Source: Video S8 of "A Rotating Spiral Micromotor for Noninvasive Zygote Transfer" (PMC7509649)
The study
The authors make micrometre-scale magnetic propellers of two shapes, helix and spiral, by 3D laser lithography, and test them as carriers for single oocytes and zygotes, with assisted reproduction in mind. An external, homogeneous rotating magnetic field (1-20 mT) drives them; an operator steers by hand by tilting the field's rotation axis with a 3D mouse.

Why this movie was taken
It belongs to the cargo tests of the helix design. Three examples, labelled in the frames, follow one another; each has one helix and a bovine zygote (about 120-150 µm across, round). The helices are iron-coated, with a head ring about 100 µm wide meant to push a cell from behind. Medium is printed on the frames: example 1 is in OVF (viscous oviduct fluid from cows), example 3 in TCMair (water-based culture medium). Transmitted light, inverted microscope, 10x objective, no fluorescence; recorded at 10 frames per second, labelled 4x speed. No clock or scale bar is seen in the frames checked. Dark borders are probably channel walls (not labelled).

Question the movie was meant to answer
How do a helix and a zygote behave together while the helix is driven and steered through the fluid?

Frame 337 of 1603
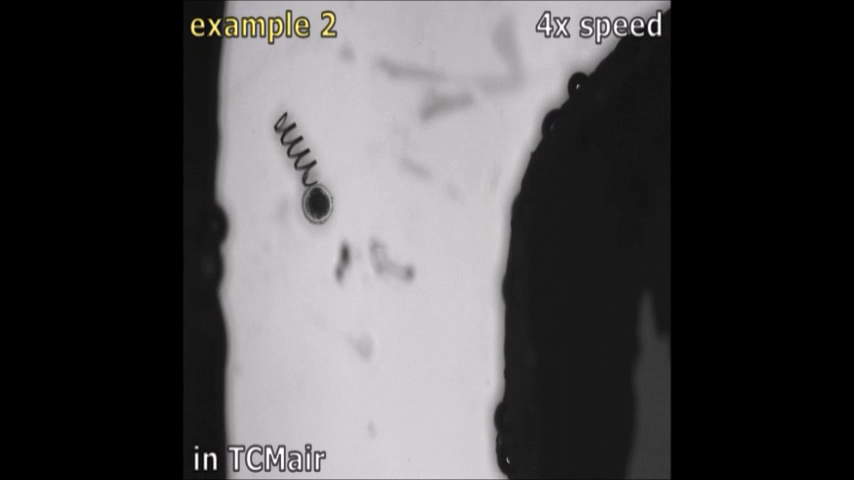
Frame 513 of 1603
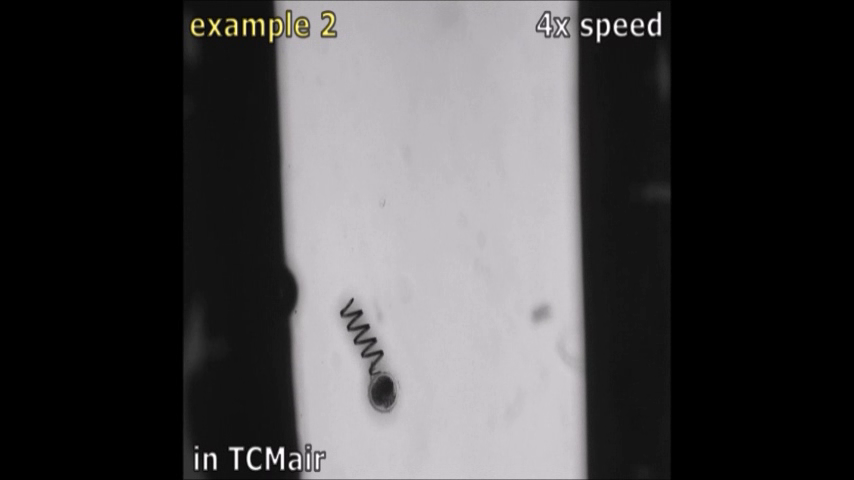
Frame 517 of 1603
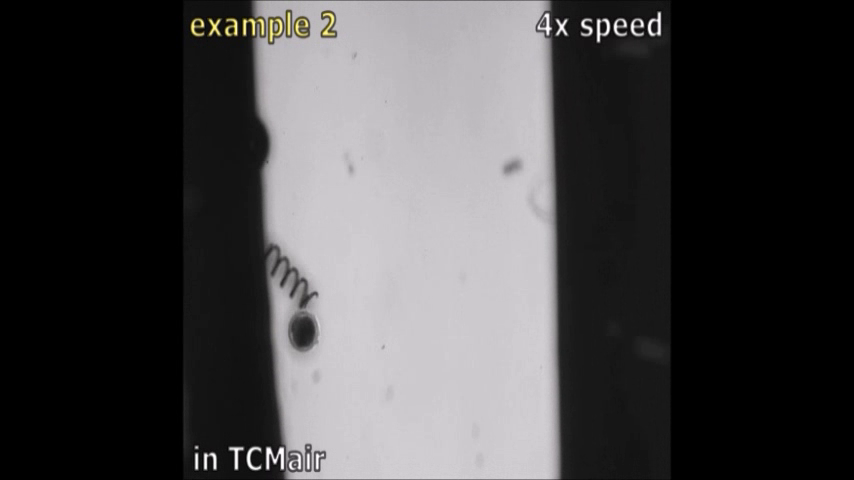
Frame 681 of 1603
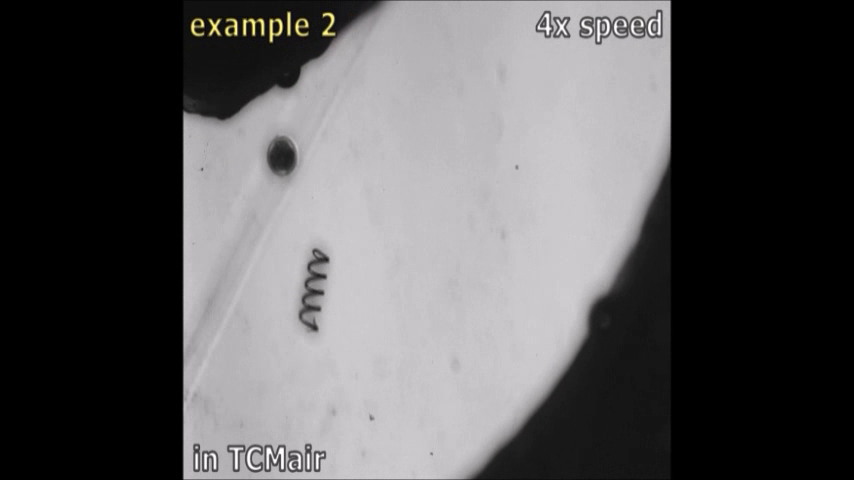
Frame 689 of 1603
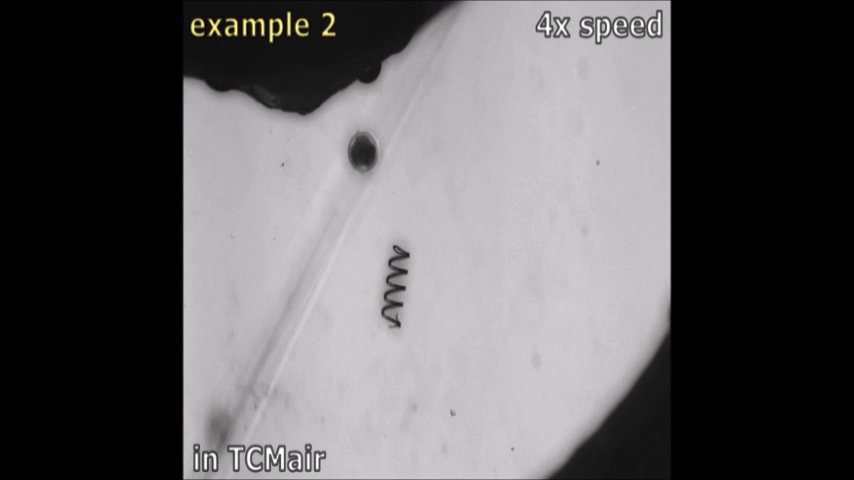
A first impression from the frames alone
The path lies to the same side of the helix's heading whichever way the pair travels. Seen: taking the cell-bearing end as the front, the path is to the right of the heading in the image when travelling down the channel (366, 503), up it (1006-1025), and in other directions in example 3 (1098-1143, 1326, 1509-1555). Steady flow or a chamber tilt would not reverse with travel direction. Established: helices turning near a wall can drift sideways. Inference: the operator is offsetting a fixed-handed rolling drift. A helix without cargo in a companion movie reportedly drifted to the other side, so rotation sense, handedness, nearby surface or cargo may set the sign.

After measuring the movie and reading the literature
Embryo-pushing micro-helices slip to their right
In both recordings that could be measured, a tiny magnetic corkscrew pushing a cow embryo slid to the right of where it pointed, whichever way it travelled; the cause of that side is not settled.

The controls that would settle the cause do not exist in these files: rotation sense, frequency, height, image mirroring, and one helix run with and without its cell on the same path. What follows is a measured motion with an untested mechanism.

A helix pushing a bovine zygote does not travel where it points. With the cell-bearing end as front and stage motion removed, both testable loaded helices, 2 of 2, moved to the right of their heading: 133 of 137 intervals in example 2 and 96% of 134 in example 3. It holds going up, left and down, and rightward in example 3; the weak sector is down-right in example 2, 4 of 6. A body-fixed sideslip nearly halves the error left by a constant chamber velocity, so flow or tilt is a minor part. The angle varies from 18 to 67 degrees. Example 1 could not be tested, and 232 of 515 intervals failed the alignment filter.

Most of the meaning is already published. The authors say helices near the floor roll as well as screw, which gives a side drift and hampers steering, and plot rolling speed in Fig S3B. PMC7614617 measured the same wall-induced drift in smaller helices. The reader's refutation needs correcting: reversing rotation should reverse screwing and rolling together, so the side relative to travel should not change.

The open point is which side. The drawn helix appears right-handed; rolling on the floor, seen from below without mirroring, it should slip left. The unloaded helix in Video S4 does, in 44 of 45 intervals. The loaded ones slip right. Within the movie the cargo comparison is mixed. After release in example 3, 7 of 7 usable intervals went left, but only 3 were straight, and before capture 2 of 2 went right. In example 2 the unloaded helix did not reverse: 8 of 10 strict intervals went right, mean 14 degrees, some as large as 41 and 55. A montage of an unloaded helix, Fig 3F, also looks right-going by eye. A change to the ceiling is unlikely at recapture in example 2, where a scratch stayed equally sharp, but is untested elsewhere.

I therefore put a real effect of cargo on the sideslip at about 18%. The simulations of loaded helices in Fig 5B and S4B were not opened and no calls remained. The sound result is a count of a known drift in two recordings, with its side unexplained.

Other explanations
1) Steady flow or chamber tilt alone, 3%: leaving out the body-fixed term nearly doubles the residual. For: a small constant term is real in both examples.
2) Tracking or stage artefact, 2%: high registration correlation; similar measurement gives the opposite sign in S4.
3) Loaded helix on the ceiling, 10-15%: scratch sharpness was 23.6 in 16 unloaded and 14 loaded frames of example 2, and a 1 px blur gives 17.1; helix and cell sharp by eye only. Against a change of surface there; untested in example 3 and elsewhere.
4) Cargo alters the sideslip, about 20-25%, as an added factor. For: example 3 after release, 7 of 7 usable intervals in frames 1570-1600 went left, -7 to -29 deg (only 3 pass the strict straightness filter), against +27 to +55 loaded at 1471-1560. Against: in example 2 the unloaded helix did NOT reverse: 8 of 10 strict intervals right, vector mean 14 deg, median 4 deg, including +55 (frame 730) and +41 (frame 829); -19 and -11 were the left ones. In example 3 before capture 2 of 2 strict intervals went right (+22, +30, frames 1033-1036); frame 1564, just off the cell, was 0; frame 1567 was +34 on a 79 deg turn. The front of an unloaded helix is inferred from travel, and headings differ between states.
5) Different handedness or mirrored image between movies, 5-10%: one design is given, and S4 example 4 and main example 2 show apparently the same basin in the same orientation (by eye).
6) Body axis misaligned with the field axis under load: untested, needs side view.

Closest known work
Nearest opened: PMC7614617 (passages): a magnetic microhelix near a bottom wall drifts perpendicular to its axis, 0.6 against 0.8 um/s propulsion at 10 Hz, because of the wall. Same effect; much smaller helix, no cargo. Also PMC7509649 (source, passages): same devices, side drift named and attributed to rolling near the floor; no side given and no cargo comparison of drift. What is left as new: the count that 2 of 2 loaded helices slip right in nearly all directions, and the mismatch with unloaded S4.
PMC6190376: opened by word search, nothing on drift. Abstract only: PMC4726319 (helical robot that rolls and swims), PMC5765130 (perpendicular wall force), PMC6215135 (automatic path control). Four searches found no paper on drift side with cargo.

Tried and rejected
First segmentation failed because helix and cell merged; one run gave no output; two unloaded trackers locked on to overlay text or found nothing and were discarded. Flow or tilt alone rejected by regression. Focal-plane change at recapture not supported in example 2. In my first draft I quoted only four near-zero unloaded intervals of example 2 (0-9 deg, frames 721-745); that was selective, and the full strict set of 10 is now given. The lower limit of the example 3 unloaded angles is corrected to -7 deg. Rotation sense could not be read from silhouettes.

